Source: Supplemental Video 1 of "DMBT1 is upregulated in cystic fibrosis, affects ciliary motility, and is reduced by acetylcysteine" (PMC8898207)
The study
The authors study DMBT1, a secreted protein of innate immunity and inflammation, in cystic fibrosis. They use patient lung tissue, a mouse model and a lung cell line, and they also test human recombinant DMBT1 (hrDMBT1) on ciliated human airway cells.

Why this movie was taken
It is the control without hrDMBT1, to be compared with a second movie with hrDMBT1 (0.5 µg/ml). Respiratory epithelial cells came from nasal swabs of healthy volunteers and were rinsed off the swab into RPMI 1640/HEPES medium. According to the methods, control samples received PBS; the results call them untreated. Imaging is phase contrast microscopy, single panel, greyscale, with no fluorescent marker: brightness reflects optical phase differences, and bright halos around objects are normal for this method. Nothing in the frames is labelled, and the paper does not say which objects carry cilia. No clock or scale bar is shown; frame rate, magnification and time after PBS addition are not given.

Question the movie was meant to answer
What is the motility of the cilia on these cells like when no hrDMBT1 is added?

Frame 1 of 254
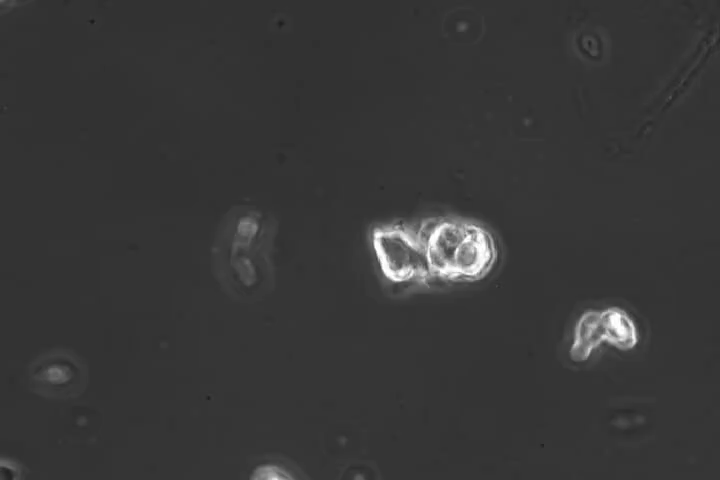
These are nasal epithelial cells, brushed out of a healthy volunteer's airway lining and now suspended in medium singly and in small clumps. In the intact epithelium, each multiciliated cell carries a few hundred motile cilia on its apical surface. Dynein motors, fuelled by ATP, slide the microtubule doublets of each cilium to make it bend, typically around ten times per second near body temperature, and the coordinated strokes move mucus along the airway. A detached cell can keep beating for hours, but with no tissue to anchor it, its cilia push on the cell itself and can rock, spin or propel it. This control asks how the cilia move without added hrDMBT1, the baseline for judging the protein's effect.

At the start, the most prominent group is a compact central clump: an angular cell pressed against rounded cells, probably two or more, with inner outlines that may be nuclei or overlapping cells. A bent pair or folded cell lies nearby, and fainter cells float out of focus. The hazy fringe along the clump's margins could include cilia, but phase halos look similar and no individual cilia can be resolved. A single frame cannot show beating, so motility is still unknown; flickering edges or turning of the clump would be the first evidence.

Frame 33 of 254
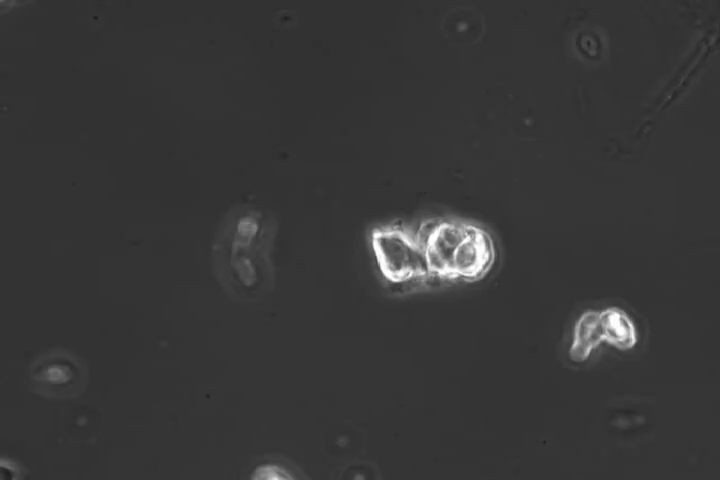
The central clump is almost certainly ciliated and beating. At the notch between the angular cell and its rounded neighbours, on the lower margin, the fringe flashes bright and darkens again three times, about once every ten frames. Under the angular cell, dark patches fade and re-form more slowly. A static phase halo would not be remodelled this way, and a focus drift would also alter the nearby folded cell, whose outline stays steady.

The likely source is dynein-driven bending, which keeps changing how the packed shafts overlap. The clump also rocks with the flashes: it slides to and fro by roughly half a percent of its length and tilts by about one degree, while the folded cell drifts smoothly without rocking. The stroke therefore pushes on the cells that bear it, as expected for rooted cilia, although mucus may be stirred at the same edge. Single shafts are not resolved, so stroke shape cannot be read. The clump neither spins nor swims away, so its forces are weak, balanced or resisted by contact with the glass. The other cells show no beating.

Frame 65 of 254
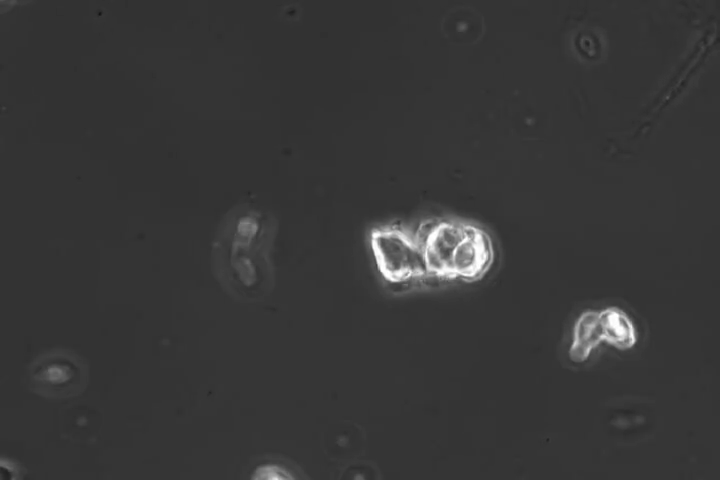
The clump keeps beating without slowing. The notch between the angular and rounded cells brightens three more times at the same interval of about ten frames, and the whole clump rocks with each flash. The band beneath it stays in place and keeps about the same depth while its dark patches shift, fade and re-form. Cilia rooted in a fixed apical surface would behave this way, whereas loose mucus or debris should be swept off or displaced. The upper margin carries a faint veil that changes far less, too little to assign to cilia.

Fine specks across the field creep slowly in roughly the same direction, even far from the clump, which suggests bulk drift of the medium rather than a current driven by these cilia. The clump and the folded cell do not follow the specks but creep slowly the other way, so they are not firmly stuck to the glass; they may be loosely held or carried by fluid at another depth. The folded cell and the paler cells show no beating. Coordination of individual cilia remains unreadable.

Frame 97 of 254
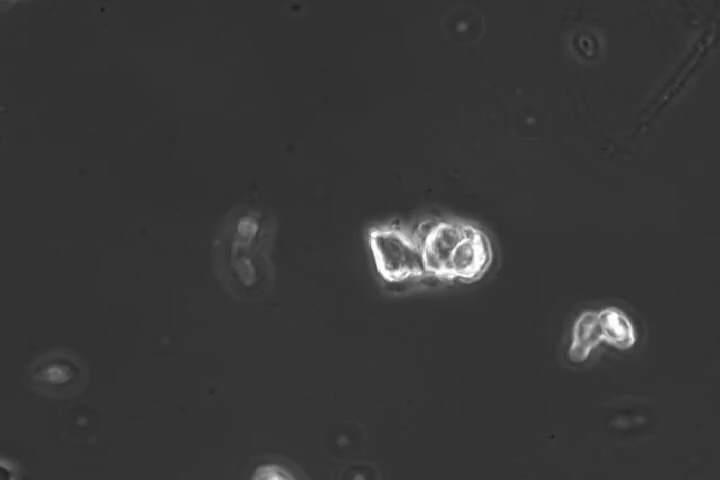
The clump keeps beating at the same sites, with no sign of fatigue. The notch between the angular and rounded cells flashes three times again, still about every ten frames, while the dark patch under the angular cell thins and returns more slowly, about twice in this interval. Such recurrence fits shafts sweeping back and forth from fixed bases. The two unequal rhythms suggest separate ciliary tufts, perhaps on adjoining cells, rather than one sheet beating as a unit. Tethered mucus may add to the look of the edge, but it could not set a rhythm by itself.

The cell bodies hold their shape but rock slightly with each flash, so part of the ciliary force moves the cells and the rest is spent on the fluid. The rocking is superimposed on a slow, steady drift. Specks above the clump and far from it creep by broadly similar amounts, and none can be followed right beside the active fringe, so fluid transport by these cilia is not demonstrated. The folded and paler cells show no beating.

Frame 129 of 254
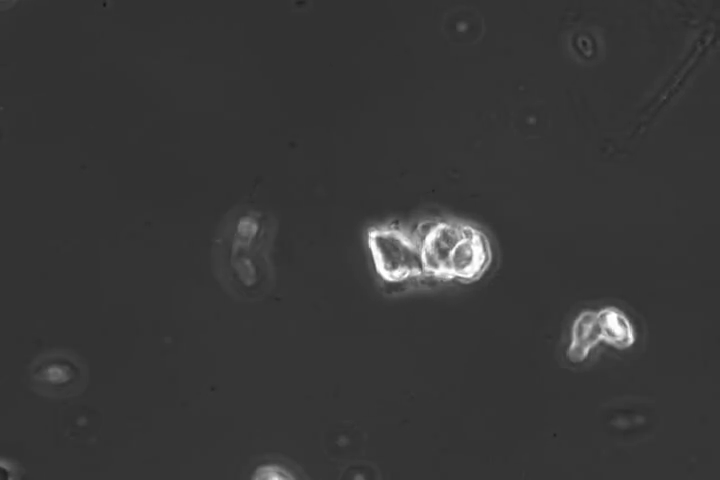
The clump's cilia keep beating, and the activity remains one-sided. The notch between the angular and rounded cells flashes three times at its usual interval, and the dark patch below the angular cell blurs into haze and returns on its slower rhythm; both dark sites are visible now. Along the opposite margin, small dark granules keep their places on the cell and the veil varies only weakly. That contrast fits polarised epithelial cells, which carry motile cilia on the apical surface; the lower edge would then be apical. Mucus caught among the shafts remains possible.

Two movements are superimposed on the clump. It still rocks to and fro with each flash, which the folded cell does not do, so the rocking is best explained by ciliary thrust. It also creeps slowly sideways, and the inactive folded cell shifts by a similar amount in the same direction, so this part is better explained by a shared drift. Specks creep the opposite way, no faster just above the clump than far from it, so transport by these cilia remains undemonstrated. The other cells show no beating.

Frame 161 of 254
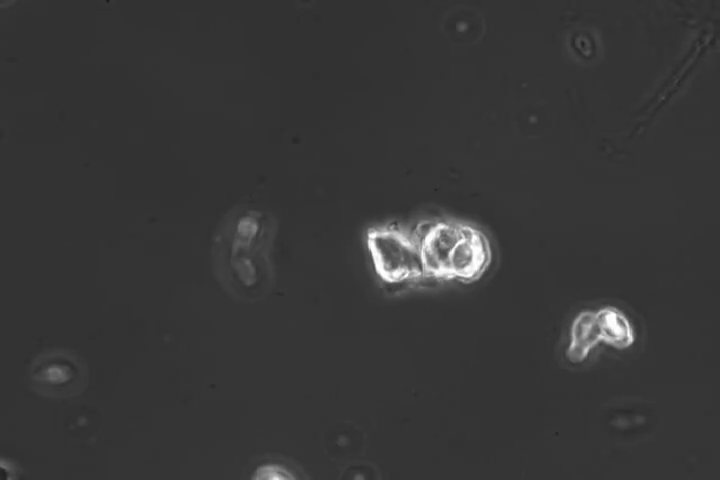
The clump's lower edge stays active, most simply explained by cilia that keep beating without added hrDMBT1. The notch between the angular and rounded cells flashes three times, about every ten frames as before, so its rate has not fallen. Beneath the angular cell, dark patches fade toward an even band and re-form about twice over the same interval, and they are present again now, with fine streaks. The regular return at the notch probably follows whole beat cycles of a tuft, even though the many overlapping shafts hide each cilium's bend. Mucus held at the edge may contribute to the streaks.

The cell bodies keep rocking slightly in time with the notch, a little less widely than before, and show no net spin. Ciliary force is thus enough to jostle the clump but too weak, too balanced or too well resisted to propel it. Specks above the clump and far from it continue their slow, broadly shared drift, giving no sign of a cilia-driven stream. The folded and paler cells show no beating.

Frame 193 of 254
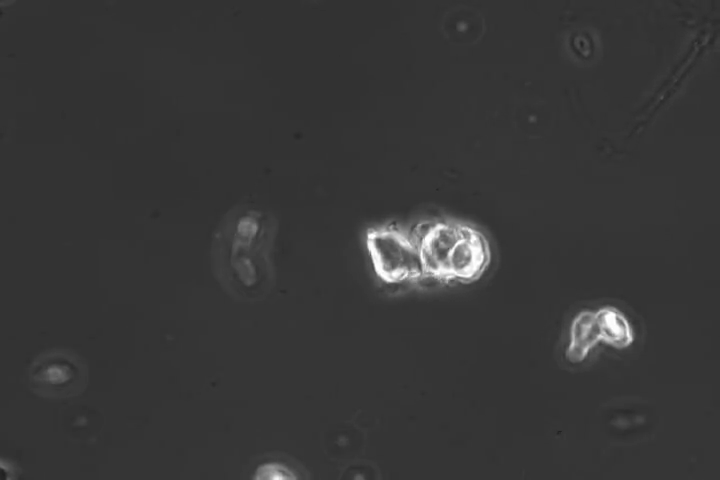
The clump's lower edge remains active, so its cilia are still beating late in this control recording. The notch between the angular and rounded cells flashes three more times at an interval of about ten frames and is brightening again now. Beneath the angular cell, the dark patch softens into a smoother band and sharpens again on its slower rhythm. In the current frame bright grains line the base of the rounded cells, where another stretch of edge also flickers, less regularly. The dark patches keep their usual distance from the cell border, so the appearance fits changing overlap of many shafts or a shift in mucus among them, and nothing shows that the stroke has changed.

The clump still rocks with the notch, while the folded cell keeps its outline without flicker or rocking, so the force is local to this clump. Specks continue creeping the same general way; those just above the clump move no faster than distant ones, which again gives no evidence of a cilia-driven stream. The motility is sustained at a steady rate per frame.

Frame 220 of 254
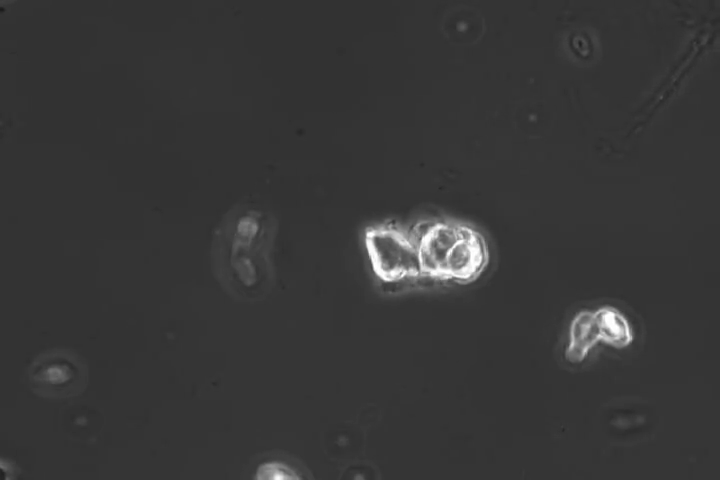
The clump's cilia are still moving as the recording nears its end, with no sign that activity is fading without added hrDMBT1. The notch between the angular and rounded cells flashes three times, again about every ten frames. The dark patch under the angular cell stays at its usual distance from the border but changes shape, spreading sideways, breaking up and becoming compact again. Mottling in the notch now joins it to the dark site near the rounded cells. Shafts overlapping differently from moment to moment would look like this, and the steady patch depth argues against a lasting change in stroke. Mucus among the cilia is still not excluded.

The clump continues to rock, and its tilt is as wide as at any time so far, slightly over one degree; ciliary thrust has not weakened. The granules on the opposite margin stay fixed to the cell, so the flicker remains one-sided. The clump and the inactive folded cell also creep together, as a shared drift would make them do. Specks above the clump creep no faster than distant ones, so these cilia still show no demonstrable fluid transport.

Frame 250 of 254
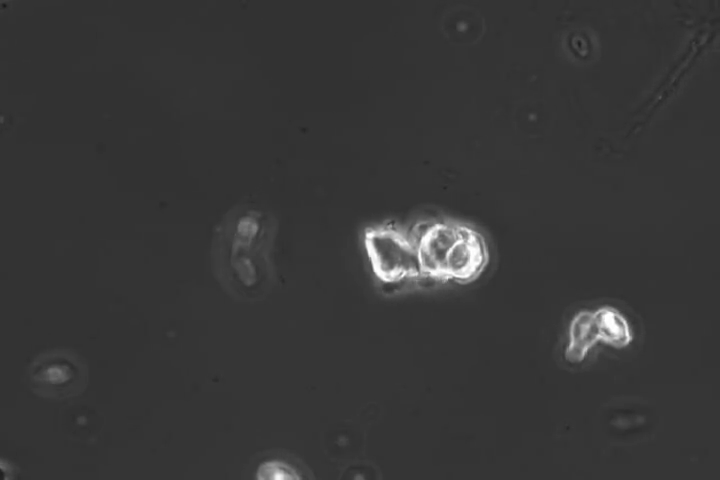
The clump's cilia are still active almost at the end of this control, so nothing suggests that beating stops or slows without added hrDMBT1. The notch between the angular and rounded cells flashes three more times, at the same interval of about ten frames. The patch under the angular cell fades while the dark patch near the rounded cells persists, and both are distinct again now. This mismatch fits two tufts with different rhythms, since the angular-cell patch has been returning more slowly than the notch throughout. They might sit on separate cells, but without resolved shafts this does not show abnormal coordination.

The clump still rocks by about one degree, while the folded cell and the paler cells show no such rhythm. Specks above the clump and far away creep by broadly similar small amounts, so fluid transport remains undemonstrated. As a baseline, the movie supports sustained, one-sided beating on a single clump, at nearly 0.1 cycles per frame in the notch. Without a known frame rate this cannot be turned into hertz, and one clump cannot represent all the sampled cells.

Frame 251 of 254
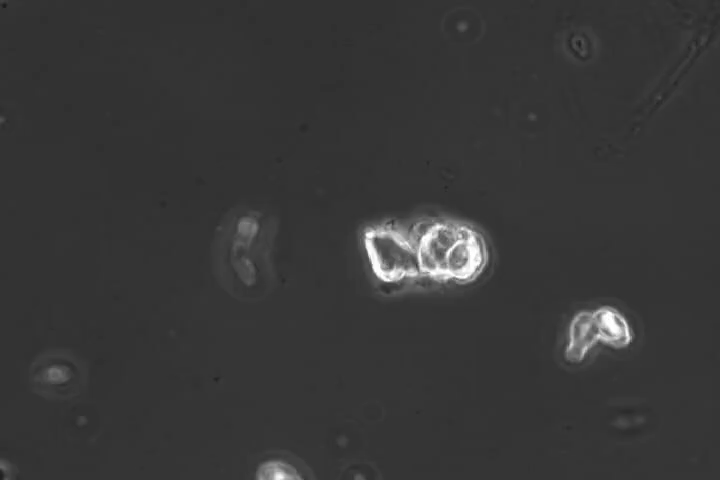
The clump's cilia show no change in activity that can be trusted over this single-frame step. The dark patch near the rounded cells breaks into fainter mottling and the one under the angular cell darkens, but the still folded cell, the pale cells and the empty background change abruptly at the same moment, far more than between any earlier frames. The video encoder has most likely refreshed the whole image here, so the new grain and contrast are not evidence of a stroke.

The timing is still informative: the notch flashed a few frames ago and the next flash is not yet due, so a darker notch is the expected phase of its cycle. The clump appears slightly displaced along its usual rocking path, but the size of that step is also unreliable because the refresh shifts the still cells' apparent positions a little. The granules and the folded cell keep their shapes. The baseline remains sustained, one-sided beating of regular rhythm, with unknown rate in hertz.

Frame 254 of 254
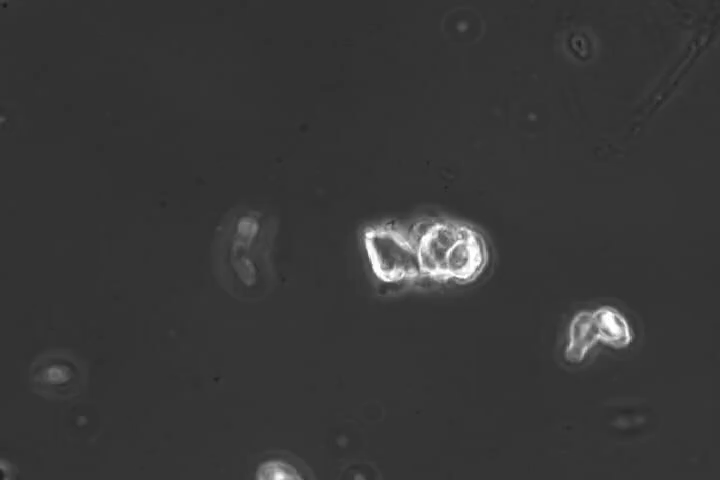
The clump's cilia are still active in the last frame, so this control ends with no visible arrest in the absence of hrDMBT1. Beneath the angular cell, the dark patch spreads along the margin and then separates into a strip close to the cell border and a deeper blob at the cell's outer corner, while mottling persists near the rounded cells. Shafts bending and overlapping differently over a fixed apical surface would probably look like this. These few frames are shorter than one beat cycle, which takes about ten frames at the notch, so they do not establish a new stroke pattern, and mucus among the cilia remains possible.

The clump's bodies shift only slightly within their usual rocking, and the folded cell holds still. For comparison with hrDMBT1, the movie offers sustained local beating on one clump, regular at nearly 0.1 cycles per frame in the notch and slower under the angular cell, with enough thrust to rock the cells. It gives no rate in hertz, stroke shape or demonstrated fluid transport.

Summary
Multiciliated airway cells use dynein to slide microtubule doublets past one another, bending apical cilia that normally move mucus. After detachment, their cilia can keep beating for hours (PMC10527713). Here, one central clump of nasal cells almost certainly did so throughout the recording. Time is available only as frame number. At frame 1 its edge was hazy and motion could not be judged. By frame 33 the notch between the angular cell and its rounded neighbours had flashed three times, and it went on doing so every 10.3 frames on average up to frame 250. Beneath the angular cell, dark patches faded and re-formed more slowly, about every 15 to 17 frames and less regularly. An abrupt change across the whole image at frame 251 is most likely a video-encoding step.

The clump rocked with each flash, sliding by about half a percent of its length and tilting by about one degree, whereas the folded cell and the pale cells did not. It also drifted slowly in the same direction as the folded cell, without spinning, so it was probably loosely held or slowly carried by the medium. No ciliary stream was evident, and no speck could be followed right beside the active edge.

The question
The movie answers the question partly. Without hrDMBT1, ciliary activity was sustained, rhythmic and local, with no visible slowing or arrest. The notch completed three cycles in each interval between notes up to frame 250, and the clump rocked in step with it. Mucus at the edge may contribute to the flicker, and no individual cilium was resolved. The rate at the notch is 0.097 cycles per frame if the camera sampled fast enough to follow each beat. Because the frame rate is not given, this cannot be stated in hertz. At 100 frames per second it would be about 10 Hz, close to the 10.1 Hz mean reported for nasal brushings from healthy children (PMC7545929), but that frame rate is only an illustration. The movie gives no stroke shape, coordination between single cilia or transport efficiency. Only one clump was clearly active, so it cannot represent all the volunteers' cells. Nor can this control alone show what hrDMBT1 does.

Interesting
First, the notch and the edge under the angular cell run at different rhythms, about 10 and about 15 to 17 frames per cycle. They could be separate ciliary tufts, perhaps on adjoining cells that beat independently after losing their place in the tissue. I am confident that the rhythms differ, but much less sure of the cellular cause. High-speed, high-magnification imaging with acetylated-tubulin and membrane staining afterwards could test this.

Second, the clump rocks but does not spin or swim. Its cilia push on the cells, yet their forces may be weak or balanced, or loose adhesion may resist them. I am confident of the rocking, which follows the notch closely, but not of what limits it. Tracking clumps on non-adhesive and adhesive surfaces, with tracer beads, could separate these explanations.

Third, the clump, the folded cell and a pale cell and fibre near the upper edge drift together, opposite to the sideways drift of most specks, while other pale cells stay still and a cell at the lower edge moves the other way. Medium at different depths or places may flow differently, and some cells may be stuck, which could mask cilia-driven currents. The opposing movement is clear, but the explanation is tentative. Bead tracking at several focal depths, with and without beating cells, could test it.

